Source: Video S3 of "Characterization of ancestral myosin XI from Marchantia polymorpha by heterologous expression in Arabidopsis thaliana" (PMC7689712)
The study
The authors characterise the single myosin XI, an actin-based motor protein, of the liverwort Marchantia polymorpha. They express it in cultured Arabidopsis cells and in Arabidopsis plants lacking four of their own myosin XIs (quadruple knockout, 4KO: xi-1 xi-2 xi-k xi-i), and examine intracellular movement, actin and growth.

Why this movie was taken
It belongs to a set comparing the cell interior in wild-type, 4KO and Marchantia-myosin-expressing plants. It shows epidermal cells of the third leaf petiole by differential interference contrast (greyscale, no fluorescent marker), in a single panel. The genotype is unsure: the main text cites Movie S3 as wild type, while the supplementary caption calls it 4KO; the caption list appears shifted by one relative to the text, so wild type is more likely. Methods give 0.5 s intervals for 30 s, matching the 60 frames. No clock is printed; the length of the white scale bar is not stated.

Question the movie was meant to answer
Do particles and cytoplasm move in these cells and, if so, how continuously, in what directions and how fast?

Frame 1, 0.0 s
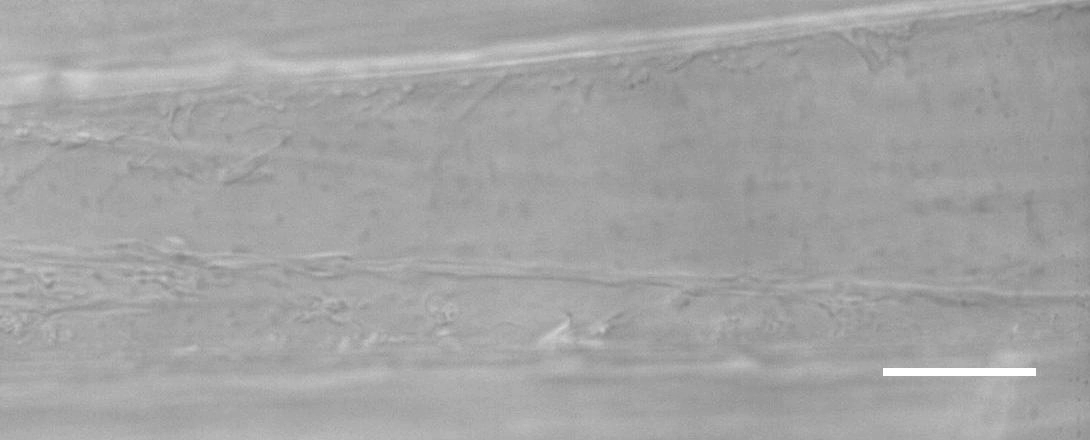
These are long epidermal cells of an Arabidopsis petiole, each probably filled by a large central vacuole that presses the cytoplasm into a thin layer under the wall and into strands. In plant cells generally, bundles of actin filaments run through this cytoplasm as tracks. Myosin XI spends ATP to walk along them; in Nicotiana leaves it hauls a fast membrane compartment, and the flow this sets up carries many organelles along passively [PMC4591342]. This streaming mixes cells too long for diffusion alone to serve quickly, and plants lacking several myosin XIs stream slowly and grow smaller. The movie asks how far, how steadily and in which directions that transport runs here. The cell is very probably wild type: the captions disagree, but in the next movie of the set the cell interior hardly moves, as expected of the quadruple mutant.

In this frame the cytoplasm looks thin and unevenly spread. Fine strands and small bodies hug the upper side wall, while the broad, smooth region below is probably vacuole with a thin cytoplasmic layer over it. Lengthwise fibrous strands follow the long boundary through the middle, which could be a shared wall or a thick strand, and the zone beneath it holds more granules and a cluster of rounded bodies, perhaps organelles. DIC shows refractive-index differences, so neither actin nor myosin is identified directly. The strands mark plausible routes, but one frame cannot show whether anything is moving.

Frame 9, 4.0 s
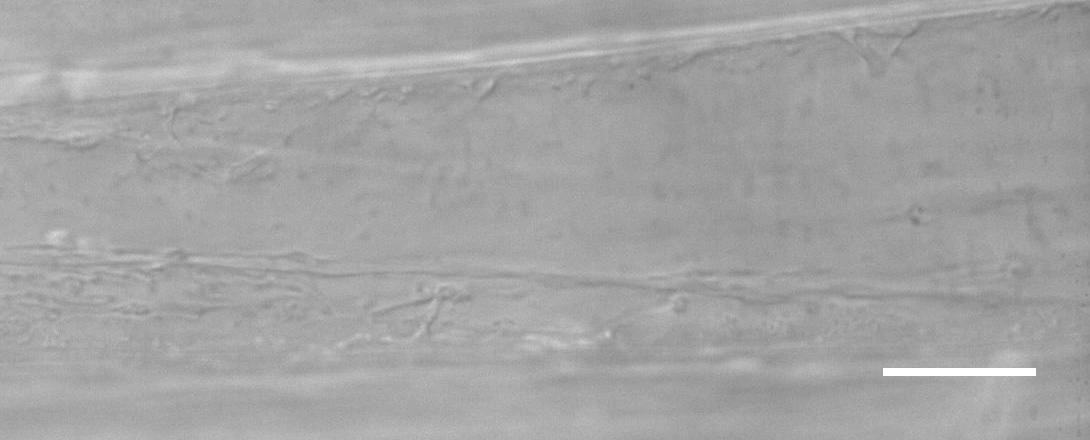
The cytoplasm is streaming, with neighbouring parts moving at very different rates and in opposite directions. A rounded body, perhaps an organelle, travels along the strands of the mid-field boundary toward the left end of the cell, covering about three-quarters of a scale bar in 4 s. It slows midway, then speeds up without reversing. A second body follows at nearly constant spacing from 2 s, so both probably ride the same moving stream or track. Such steady, one-way travel is hard to explain by diffusion and fits myosin XI pulling cargo along aligned actin, though neither is visible here. Just beneath, a granular layer creeps the other way, toward the right, at only about 0.05 scale bar per second. It could be a return flow, or cargo on actin of the opposite polarity.

Below the boundary, a compact body gives way to an oblique, branching strand, showing the cytoplasm being remodelled within seconds, perhaps as motors pull on membranes and actin bundles. Meanwhile the V-shaped strand at the upper wall keeps its place, and a small body toward the right end, distinct from 2 s, barely advances. Transport is therefore fast but local.

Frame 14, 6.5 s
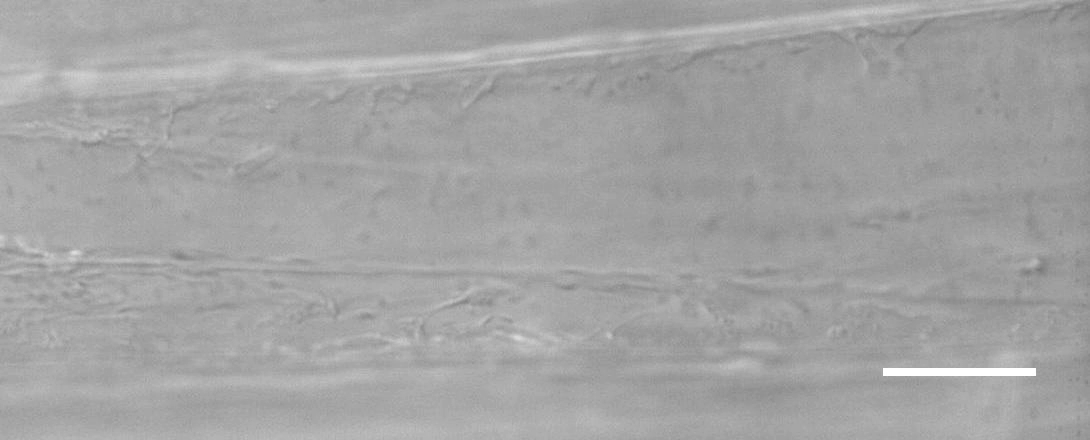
Streaming continues as a patchwork of moving and anchored regions, but a body that seemed almost stuck has now joined it. The leading body of the pair on the boundary strands reaches the left edge at nearly its earlier rate, about a fifth of a scale bar per second, with the second close behind, so this route sustains one-way transport. The small body toward the right end creeps at first, then speeds up in the same direction after about 5 s, drawing out into a streak. Its slowness was therefore not permanent anchoring; perhaps it engaged a moving track or the motors hauling it overcame a tether.

Below the boundary, a rounded body holds its position, then loses its outline, perhaps by deforming or leaving focus. A bright granule nearby stays fixed while material on the strand above slides left. The branching strand loses one arm and stretches to the right from a nearly fixed base, as expected if motors or flow pull on anchored cytoplasm, so not every local movement follows the main stream.

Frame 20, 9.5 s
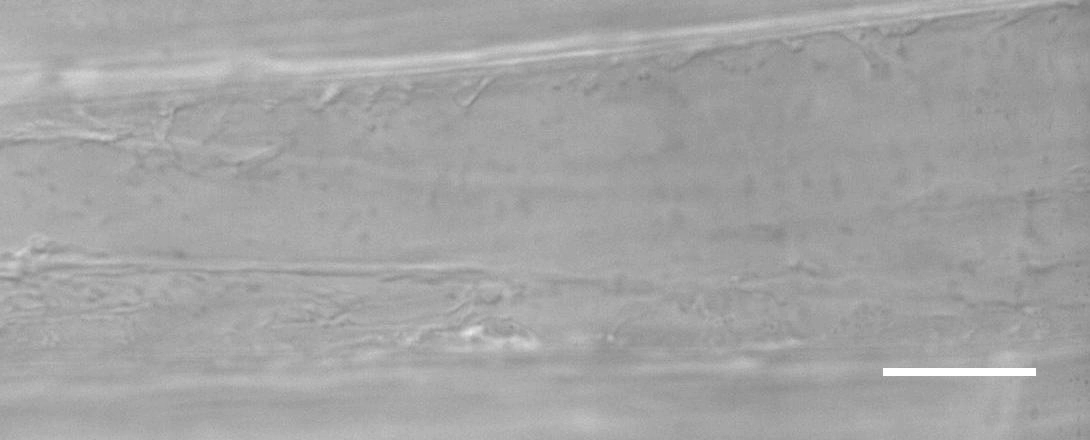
The cytoplasm is now reshaping one of its own transport routes. The thick mid-field strand loses its right-hand stretch: its abrupt end, clear by 7.5 s, moves left at about a third of a scale bar per second, leaving only thinner strands behind. A wall could not do this, so the route is probably a cytoplasmic strand, not a shared wall. The strand may be sliding along with the stream, pulled by myosin XI, or peeling out of the focal plane.

Beneath it, the branching strand folds into a compact tangle. A bright-edged body drifts left more slowly, about a tenth of a scale bar per second, as a rounded, granular outline resolves behind it, perhaps a plastid turning into focus. The granule beside it stays fixed, so anchoring remains local.

Over the vacuolar region, the load that set off from near the right end keeps travelling left, as a dark streak about half a scale bar long by 9.5 s whose rear advances at nearly 0.2 scale bar per second. This is a second leftward route, separate from the mid-field strand.

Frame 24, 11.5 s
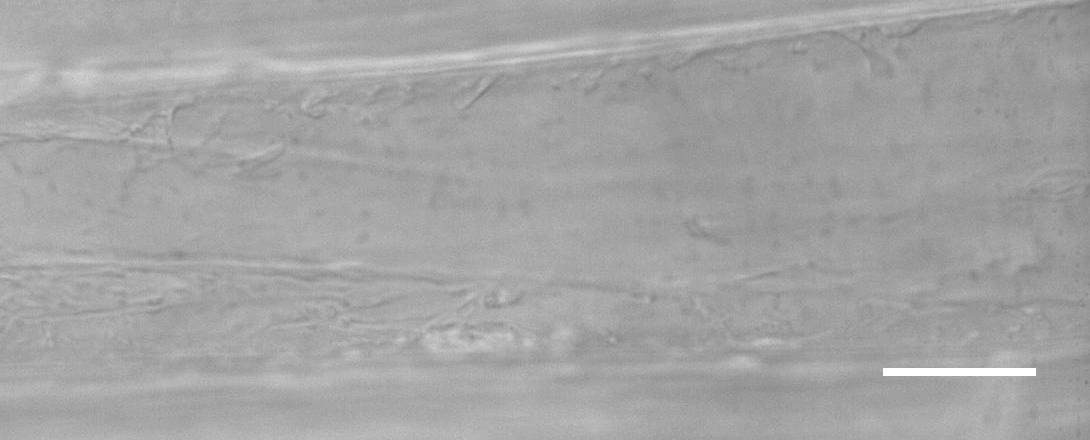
The cytoplasm keeps draining toward the left end of the cell along the mid-field route, and the route outlasts it. The thick strand's trailing end, now with a small swelling, recedes by about three-quarters of a scale bar in 2 s, while a thin, continuous strand persists behind it. I earlier described the cell as reshaping the route itself; more likely a thick load of cytoplasm slides off along a track, probably actin, that remains. The cluster of bodies ahead of it leaves at the left edge.

Just below, the tangle tightens into a compact body that hardly shifts, so whatever tethers it withstands the nearby flow. The bright-edged body continues left at about a tenth of a scale bar per second and resolves into a granular, elongated shape, consistent with a plastid turning or coming into focus.

Over the vacuolar region, the streak from the right end stops advancing at its front while its rear keeps arriving, so it shortens and hooks over. Its forward pull has probably failed at the front, while links within the load still gather it. Near the upper wall, strands at the left rearrange.

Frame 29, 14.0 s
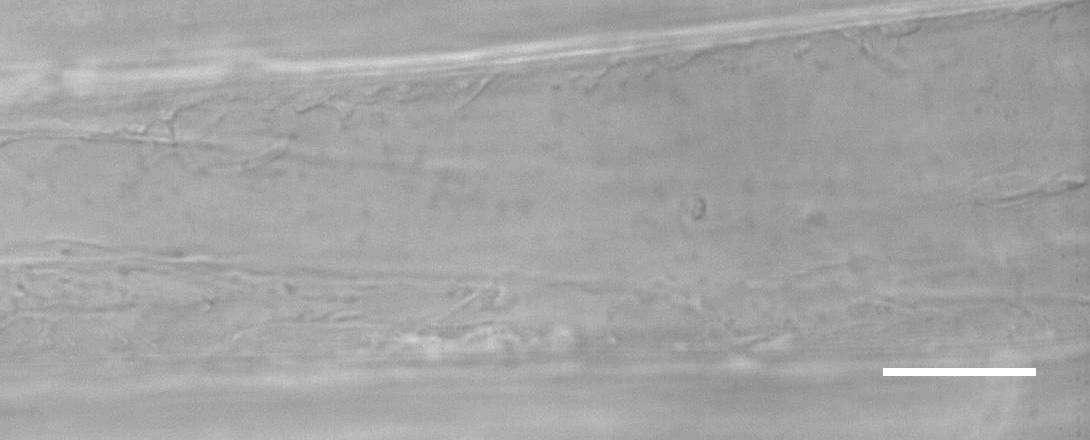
The stream along the mid-field route keeps running toward the left end of the cell: the thick strand's trailing end recedes by about a scale bar in 2.5 s, with only a slight lull midway, and a thin strand remains behind. This supports a load sliding along a lasting track, probably actin. Just beneath, a small dark body creeps the other way with the rest of its granular layer, suggesting oppositely polarised actin or a local return flow.

Over the vacuolar region, the hooked load finishes gathering into a compact, rounded body with almost no net travel, so it has probably lost its steady motor pull. A strand at the right end extends leftward at a modest pace, perhaps a new load entering the same route.

The bright-edged body still drifts left but loses its outline and becomes a granular patch, weakening my plastid reading; it may be clustered organelles. The compact tangle stays tethered. The V-shaped strand keeps its base, but its free arm thins and lengthens, so "anchored" describes only its attachment.

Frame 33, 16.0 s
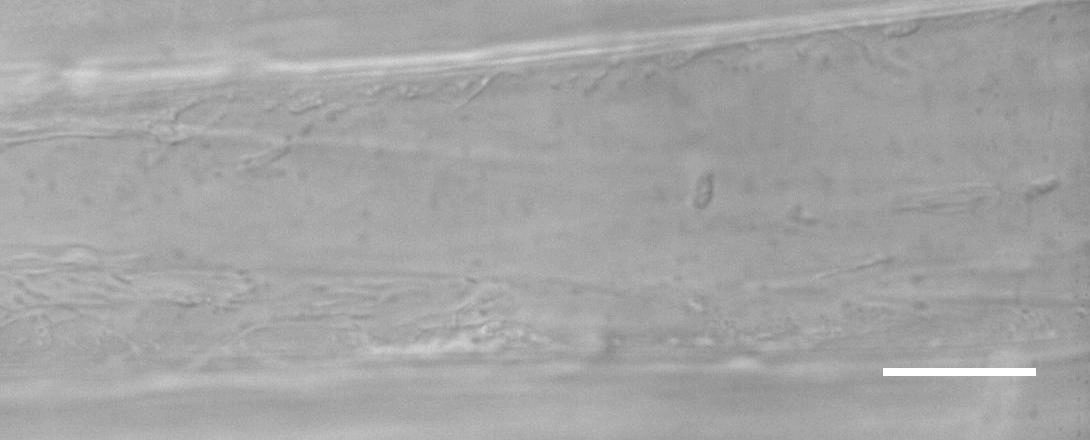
Cytoplasm in this cell is moving both ways along the cell's length, so streaming is not a single current. The load at the right end lengthens toward the left: its leading strands start slowly, then advance about half a scale bar in 2 s, while the dark body behind covers only half that. The load therefore stretches and a gap opens, as expected if its parts are pulled unequally. Along the mid-field route, the thick strand keeps receding leftward.

Near the lower wall, a bright rounded body that had been pausing starts to move right at about a tenth of a scale bar per second, blurring as it goes. This strengthens the case for opposing lanes, probably actin of opposite polarity, though return flow remains possible.

Over the vacuole, the stalled load hardly travels along the cell but lengthens across its axis and shifts toward the upper wall, so it is reshaped or turned without sustained pull along the track. The tangle loses its compact form after 14.5 s and opens into looped strands, so the hold that had kept it together is loosening.

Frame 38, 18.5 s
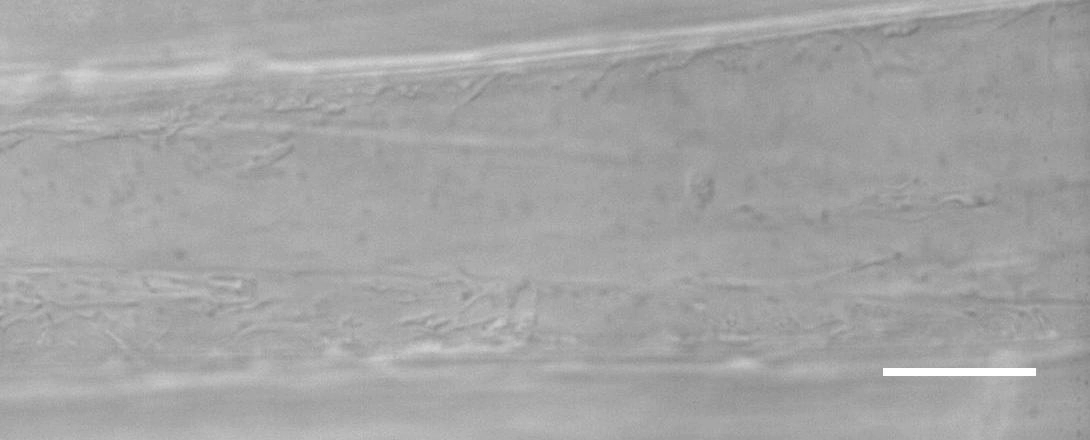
Transport along the mid-field route empties a load completely while the track stays behind. The thick strand's trailing end slides out past the left edge by about 18 s, at roughly 0.4 scale bar per second, and a thin line remains. The granular patch just beneath holds its trailing edge almost still, so drag from the stream does not carry all the cytoplasm beside it.

At the right end, the dark body now covers about 0.4 scale bar and closes on its leading strands. The load's earlier stretching was therefore temporary, perhaps because its parts engage motors intermittently.

The bright body near the lower wall was not lost at 16 s: it keeps moving right, now at about 0.2 scale bar per second, twice its starting rate, and dims only at the end, supporting a sustained opposing lane. The tangle has unravelled into diverging strands, and an upright fold appears beside it, reaching from the lower granular cytoplasm to the mid-field strand, probably membrane-bounded cytoplasm pulled between attachments. Over the vacuole, the stalled load blurs in place.

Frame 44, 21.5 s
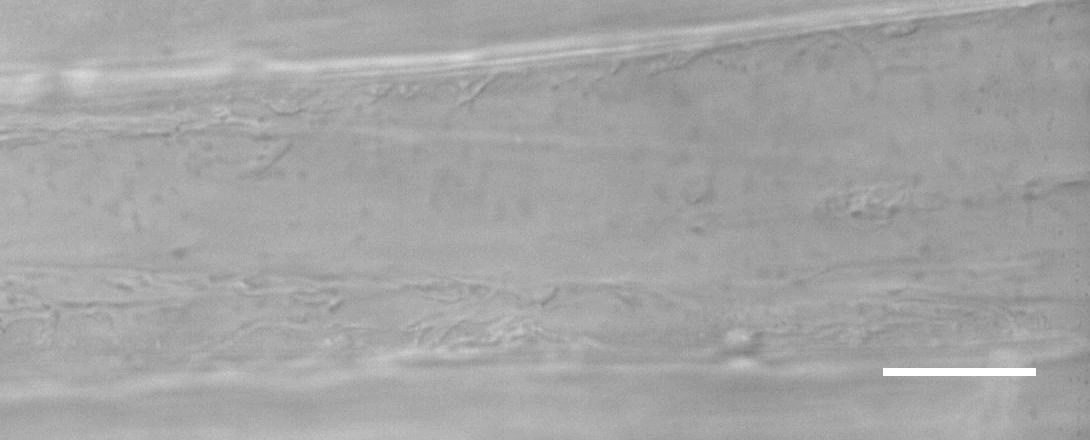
Cargo at the right end is being carried unevenly and is now bunching up. The load's front advances until about 20 s, then stops beside a small upright feature that hardly moves, while its rear keeps arriving, so it contracts into a granular clump. An obstruction or a local loss of motor pull could do this, and the load ahead of it stalled and gathered in the same way. A small dark body between the two keeps creeping left, speeding up after 19 s to about 0.15 scale bar per second, and passes beneath the blurred, stalled load. Cargo can therefore still pass that site, which argues against a complete block, though the bodies may lie at different depths.

Near the lower wall, the bright rounded body sharpens again while moving right nearly half a scale bar in 3 s. It can be followed through its dimming, so one body has held this opposing lane since 14 s.

The granular patch loses its sharp trailing edge, and the upright fold collapses by about 20.5 s into an arched strand that creeps right, perhaps as an attachment releases. The tangle's former site therefore no longer holds a single tethered body.

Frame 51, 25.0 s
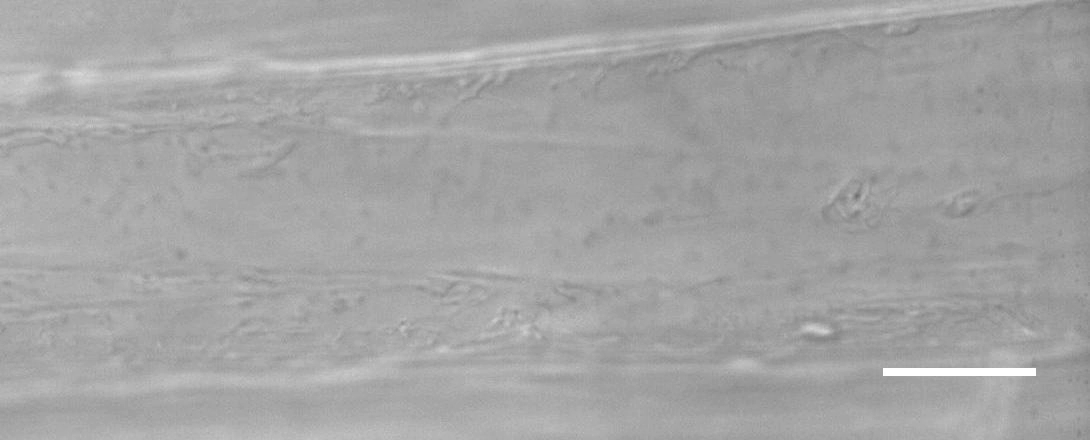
Opposing transport continues, but cargo on the right-hand route piles up while the lane near the lower wall keeps running. The granular clump's front stays put as its rear draws in, and the clump rises across the cell axis into a rounded, looped mass. Its forward pull has probably failed while membrane or actin links still gather it together. A second, smaller load follows leftward for about two-thirds of a scale bar, rounds up with a thin strand behind it, and slows after about 24 s, still well short of the clump. Direct collision therefore cannot explain that slowing; a patch of weak motor engagement or local tethering could.

Near the lower wall, the bright body moves right about 0.15 scale bar per second and sharpens into a lens-shaped organelle. Its bright neighbour at the wall stays in place, which favours track-bound transport over bulk flow. Along the left part of the upper wall, granular strands also advance rightward, so the opposing traffic is not confined to the lower lane.

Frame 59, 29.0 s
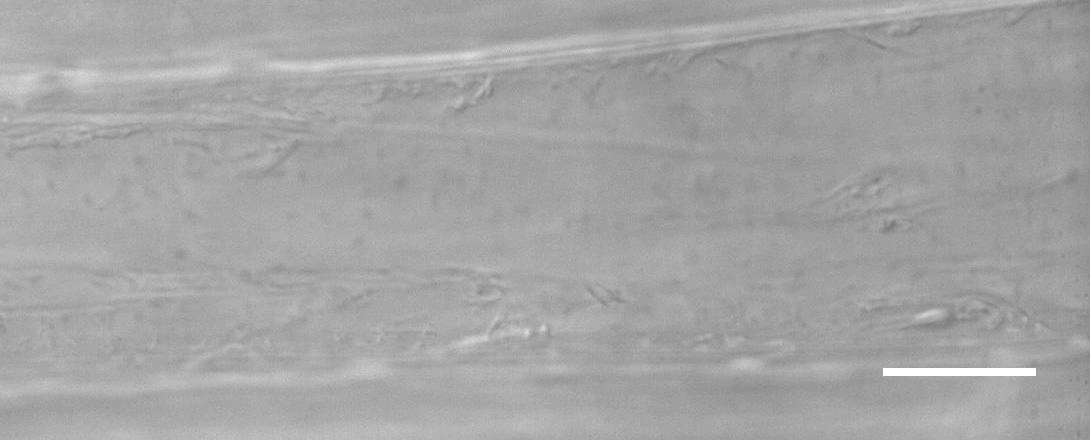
Both opposing lanes keep running, and the stalled cargo on the right-hand route is loosening rather than packing tighter. The second load moves left about half a scale bar, at the reduced rate it had fallen to after 24 s, and then stops beneath the clump by 28.5 s, so its slowing led to a halt. As it arrives, the clump stays in place but opens into oblique strands; the passing load may be shearing it, or its internal links may be releasing. The load trails thin strands, as expected for membrane or cytoplasm drawn out behind moving cargo.

Near the lower wall, the lens-shaped organelle accelerates rightward from about 0.16 to 0.25 scale bar per second after 27.5 s, tilting toward curled strands just ahead, while its neighbour at the wall still does not move. Perhaps more motors engaged, or it joined a faster track.

Further left by the lower wall, a looped mass brightens and then spreads into a branched strand by 28.5 s without leaving its place, while strands above it creep right. Such vigorous transport suits wild type: in the sibling movie that fits the quadruple mutant, most of the cell interior stays still.

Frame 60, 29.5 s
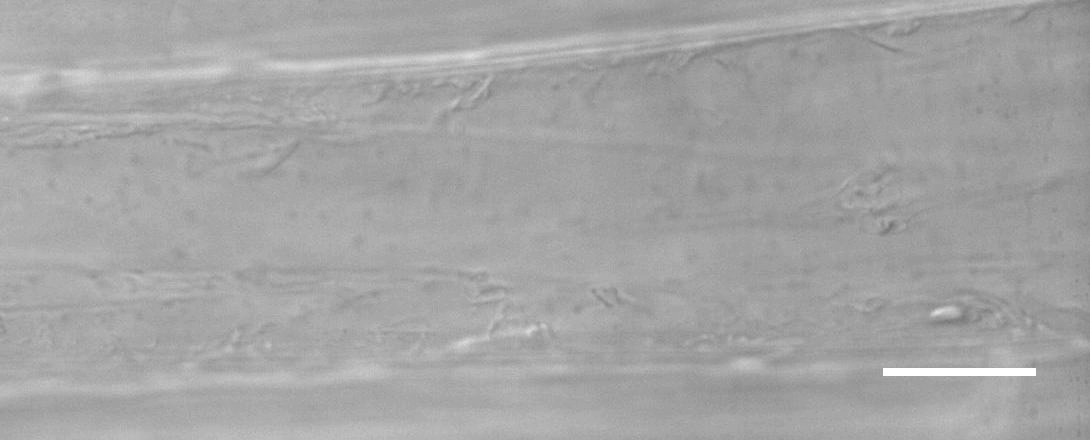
The stalled cargo near the right end gathers itself back up, while the lane near the lower wall keeps running. The clump draws in its leftward oblique strands and becomes rounded and looped again within half a second, so the loosening I described at 29 s was not lasting; its membrane or actin links probably still hold and recoil. The second load beneath it has not advanced since 28.5 s, too briefly to distinguish a pause from snagging.

Near the lower wall, the lens-shaped organelle moves right about a tenth of a scale bar, slightly slower than its recent burst. It closes on the curled strands, which shorten ahead of it while the granules beyond shift less, suggesting compression or rearrangement of cytoplasm in its path. A small oval outline sharpens behind, perhaps another organelle entering this lane.

The strand that remains of the V at the upper wall extends its free arm while keeping its base. The movie therefore ends with fast, two-way transport beside stalls and anchored regions, consistent with myosin XI on actin but without identifying either.

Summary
In these petiole cells, cytoplasm lies as a thin layer and strands around what is probably a large vacuole. Elsewhere, myosin XI is known to haul membranes along actin, setting up a flow that carries organelles [PMC4591342]; DIC shows only the resulting movement. From 0 to 6.5 s, rounded bodies ride the mid-field route to the left end of the cell without reversing. The thick strand's trailing end then follows, clear by 7.5 s and gone by about 18 s, leaving a thin strand that probably serves as a track. Just beneath, a granular layer creeps the opposite way from the start. On the right-hand route, a first load runs left from about 2.5 s and stalls near 11–12 s; a larger one enters near 14 s and bunches at 20–25 s; a smaller one stops beneath it by 28.5 s. Near the lower wall, one bright body moves right from 14 s to the end. A tangle holds its place from about 9 to 14.5 s, then unravels. Transport is thus local, two-way and unevenly continuous.

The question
The movie answers it in relative terms. Particles and cytoplasm clearly move, along the cell and in both directions. Leftward travel is steadiest on the mid-field route, at roughly 0.2–0.4 scale bar per second (0–18 s; compare 0.0, 9.5 and 16.0 s). Rightward travel is slower: about 0.05 scale bar per second under the mid-field strand and 0.1–0.25 near the lower wall, where the bright body covers about 2.5 scale bars between 14 and 29.5 s. Right-hand cargo creeps, runs and stalls (2.5–29.5 s). Without a bar length there are no absolute speeds. The next movie of the set, at the same image scale, shows an almost motionless interior as expected of the quadruple mutant, so this cell is very probably wild type. The contrast fits myosin XI-driven streaming, but each is a single cell and no motor is seen here.

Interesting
First, a thick load slides off while a thin strand persists (7.5–18 s). Track and cargo layer may be separable, with membranes dragging a cytoplasmic sleeve. Moderately sure, since focus could contribute; image Lifeact and an ER marker together in three dimensions.

Second, loads on the right-hand route stall repeatedly. The first stretches to half a scale bar, then its front stops and its rear catches up (9.5–12.5 s); the next does the same (18.5–25 s), and a third halts at 28.5 s, though a small body still passes the first (19–22 s). Motors may let go at the front while elastic membrane or actin links gather the load. Moderate confidence, because depth differs; track labelled ER, actin and organelles quickly, or cut strands by laser to test for recoil.

Third, the tangle moves right, holds within a few hundredths of a scale bar from about 9 to 14.5 s beside moving lanes, then opens and drifts right. It may mark a temporary attachment, such as an ER–plasma membrane contact. Confident of the hold and release, unsure of the cause; label VAP27 or NET3C with ER, and test whether mutants lose such holds.

